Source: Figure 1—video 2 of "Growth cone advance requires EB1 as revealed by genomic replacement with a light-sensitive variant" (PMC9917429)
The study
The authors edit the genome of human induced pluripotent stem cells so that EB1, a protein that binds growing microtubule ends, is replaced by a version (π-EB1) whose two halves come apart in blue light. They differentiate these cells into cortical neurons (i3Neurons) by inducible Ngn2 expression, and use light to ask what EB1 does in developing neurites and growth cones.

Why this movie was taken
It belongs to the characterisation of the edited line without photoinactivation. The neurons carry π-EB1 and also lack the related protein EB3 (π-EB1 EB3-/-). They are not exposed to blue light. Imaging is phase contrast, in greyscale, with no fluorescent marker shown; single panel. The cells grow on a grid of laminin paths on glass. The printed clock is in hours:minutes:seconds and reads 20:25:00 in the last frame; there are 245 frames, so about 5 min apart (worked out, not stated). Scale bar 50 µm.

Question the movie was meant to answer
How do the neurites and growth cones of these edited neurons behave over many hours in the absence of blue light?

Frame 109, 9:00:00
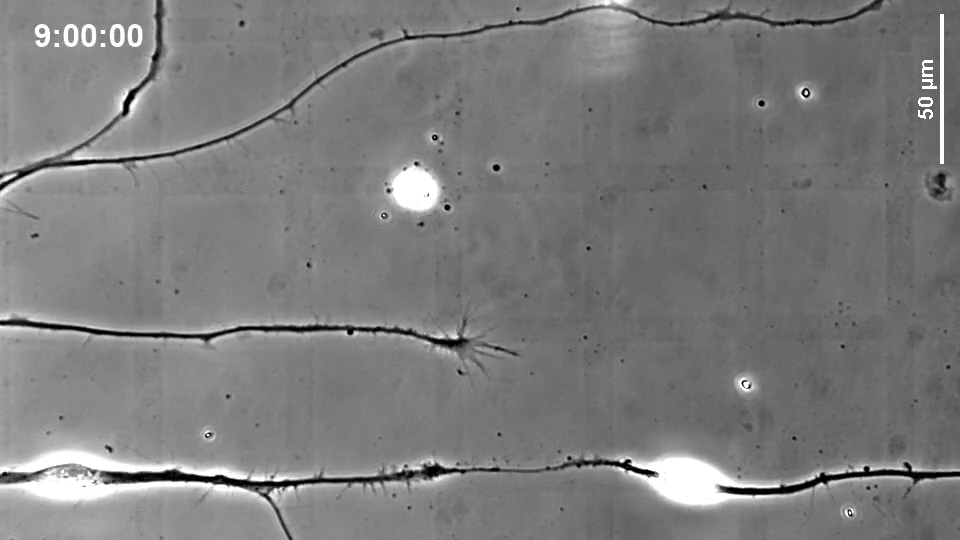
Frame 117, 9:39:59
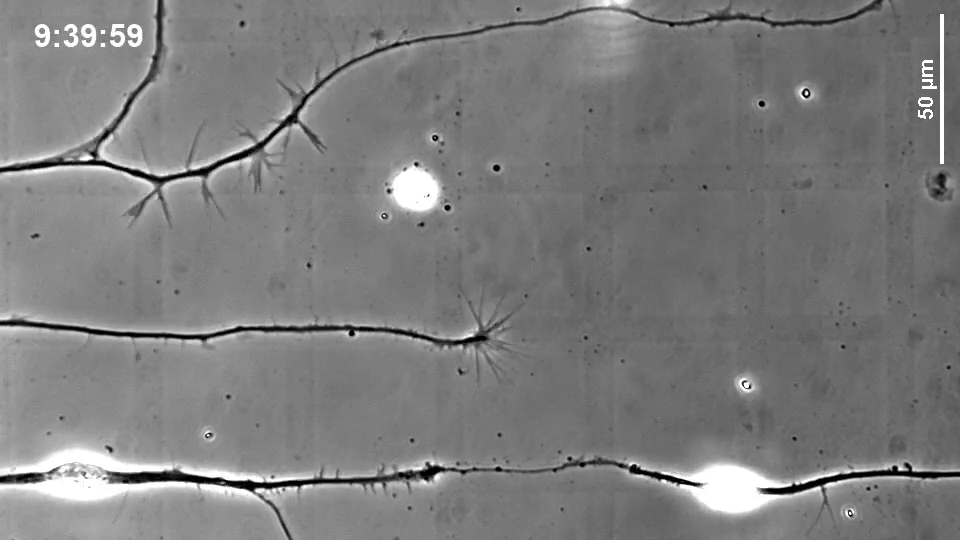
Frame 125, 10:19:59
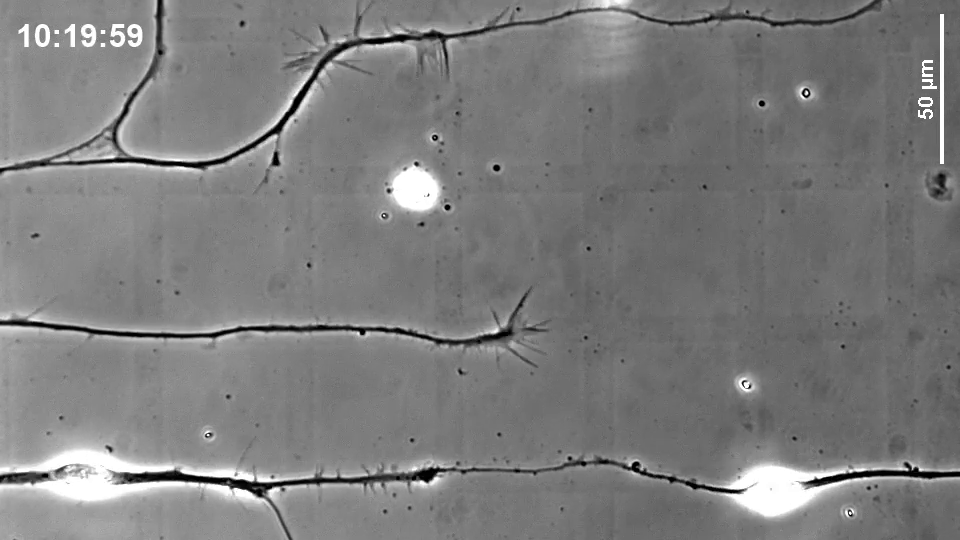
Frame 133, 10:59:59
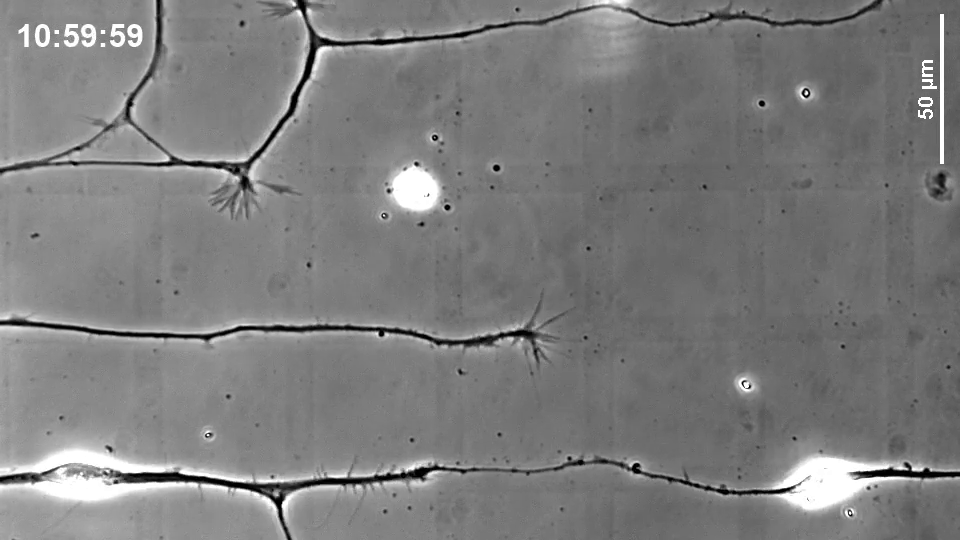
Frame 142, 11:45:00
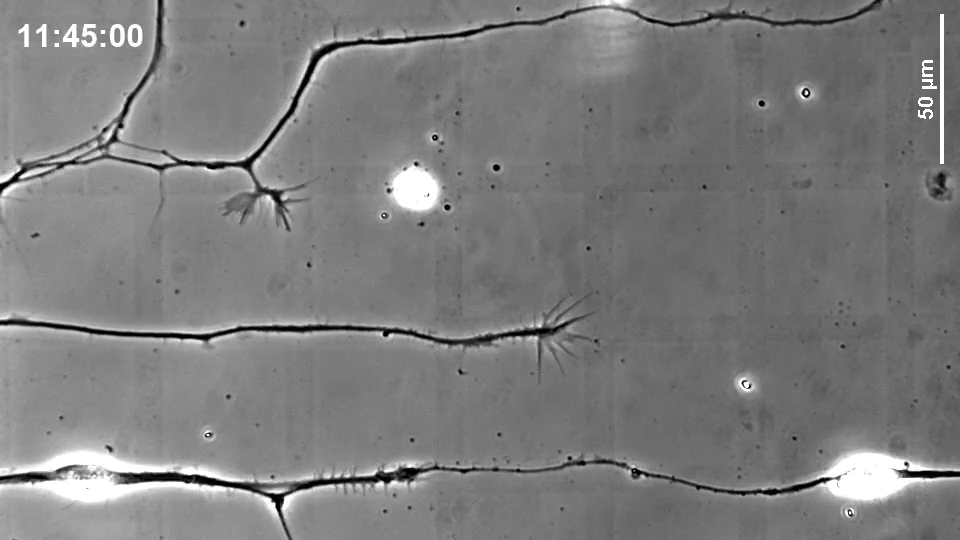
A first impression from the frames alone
Growth-cone-like fans run back along existing shafts on three neurites, and each run comes just before remodelling. Seen: a filopodial front runs away from the fork along the upper neurite (about 9:05-10:35), filopodia then run back to a corner, and a new leading growth cone opens there. On the right lower neurite a fan travels about 95 µm inward, then returns to the tip, which resumes growth along the path. On the left neuron a swelling with filopodia travels along the side process to the cell body just as the leading neurite is lost. The contact sheets and notes give roughly 1-1.7 µm/min in both directions, several times faster than the middle-left growth cone advances. Known: actin waves in other young neurons run from cell body to tip, so the inward legs are unexpected for that mechanism. Inference: a growth-cone engine may detach from a stalled or unsuccessful tip, travel back along its own shaft and be redeployed elsewhere. A second neurite following the shaft remains possible.

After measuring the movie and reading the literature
Growth-cone-like bulges run backwards along neurites
In one film of human neurons kept away from blue light, fan-shaped swellings that look like growth cones crawled about 65 and 125 micrometres in the inward direction along two of three neurites examined, but whether each belongs to that neurite or to a second one following it could not be tested.

The deciding test, labelling to tell one neurite from two, cannot be done on these films. There is also no long film of unedited neurons. What follows is therefore a confirmed movement with an untested mechanism, seen on two of the three neurites named, in one movie.

On the upper neurite a filopodial front moves about 125 µm along the shaft at 1.35 µm/min, coming in from the left edge of the field; its origin is not seen. The shaft ahead is unchanged and the shaft behind roughly doubles in darkness. Filopodia return to the lower corner and a new growth cone opens. On the lower right neurite a fan leaves the tip region, moves inward about 65 µm by its peak and further by its edge, turns and returns at 1.44 µm/min. The old stub is absorbed and growth resumes at 0.52 µm/min. A reference growth cone advances at 0.20 µm/min. On the left neuron I could follow no swelling to the cell body, and the cell dies.

Either a wave or bolus moves inside one neurite, or a second neurite's tip follows the first. After the upper front passes, the distal link returns to its earlier low darkness, which speaks against a lasting second neurite. But that link had also thinned once before without a run. On the lower neurite the shaft did not thin behind the inward run, and it darkened ahead of the fan and behind the returning one. Those readings do not fit simple inward transport and leave a second neurite possible.

The light-barrier film helps. On its single visible neurite, all three tip retractions are followed by an inward bolus, the last faint; the clearest runs at 0.49 µm/min and leaves a thinner shaft. These are slower, light-triggered and have few filopodia, so they show that such boluses exist in these cells and do not prove the same cause here.

Redeployment is weak. Two of three runs came before remodelling, and at the barrier the tip regrew without the bolus having returned.

The passages and two figures I opened do not mention these runs. Outward growth-cone-like waves are well known. Inward waves from growth cones are reported under local ARP2/3 inhibition, and in 1 of 19 controls. What is left as new is a small description of long inward runs without drug or light.

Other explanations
(1) A second neurite's growth cone follows the shaft (about 30%). For: darkening behind the upper front and behind the lower return leg; gradual darkening of the lower shaft from the soma side; the upper fan enters from outside the field; several neurites meet at the fork. Against: the distal upper segment returns to its low level; no clear step down behind the lower inward leg (left/right about 0.8-1.1, fr 198-208), although that also goes against simple inward transport of mass. 
(2) Ordinary contractile retraction of axoplasm (about 15%). For: light-triggered cycles, distal thinning. Against: the mass carries filopodia and one fan reverses. 
(3) Focus, drift or display artefact (<1%): drift at most 1 px. 
(4) Left neuron only: swelling and rounding of a dying cell, favoured.

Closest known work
Nearest: PMC13538037 (Nature 2026; opened, passages read). With ARP2/3 inhibitor on the soma, neurites outside the perfused area made retrograde waves from growth cones to the soma in 14 of 25 experiments, against 1 of 19 controls; actin condensates move somaward in retraction. Same: a growth-cone wave running inward, rarely without drug. Differs: drug, unpolarised cultured cortical neurons, actin label. 
PMC5741660 (opened, passages): growth-cone-like waves from soma to tip, 2.2 µm/min; same form, and the outward leg fits it. 
PMC5372798 and PMC4805541 (opened, passages): outward waves with mass transport and shaft widening. 
PMC12457675 (opened, passages): actin waves aligned with the neurite. 
PMC9635824 (abstract only): retrograde microtubule flow. 
Left as new: only the description, in 2 neurites of one film, of long inward runs without drug or light, one turning round and one followed by a new tip at a corner. 
From memory, unchecked: bidirectional motile varicosities in regenerating axons.

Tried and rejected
Trackers of the middle growth cone on wrong rows were discarded; a check is valid. The shaft-thickening edge on the upper neurite was noisy (2.0 µm/min, r2 0.70), so the filopodial front was used. The left-neuron kymograph gave no continuous inward track. My earlier statement that the distal upper link thinned below its earlier level is withdrawn: it returned to the level of fr 85-94. Searches for U-turning axons, motile varicosities and retrograde boluses found no closer paper.

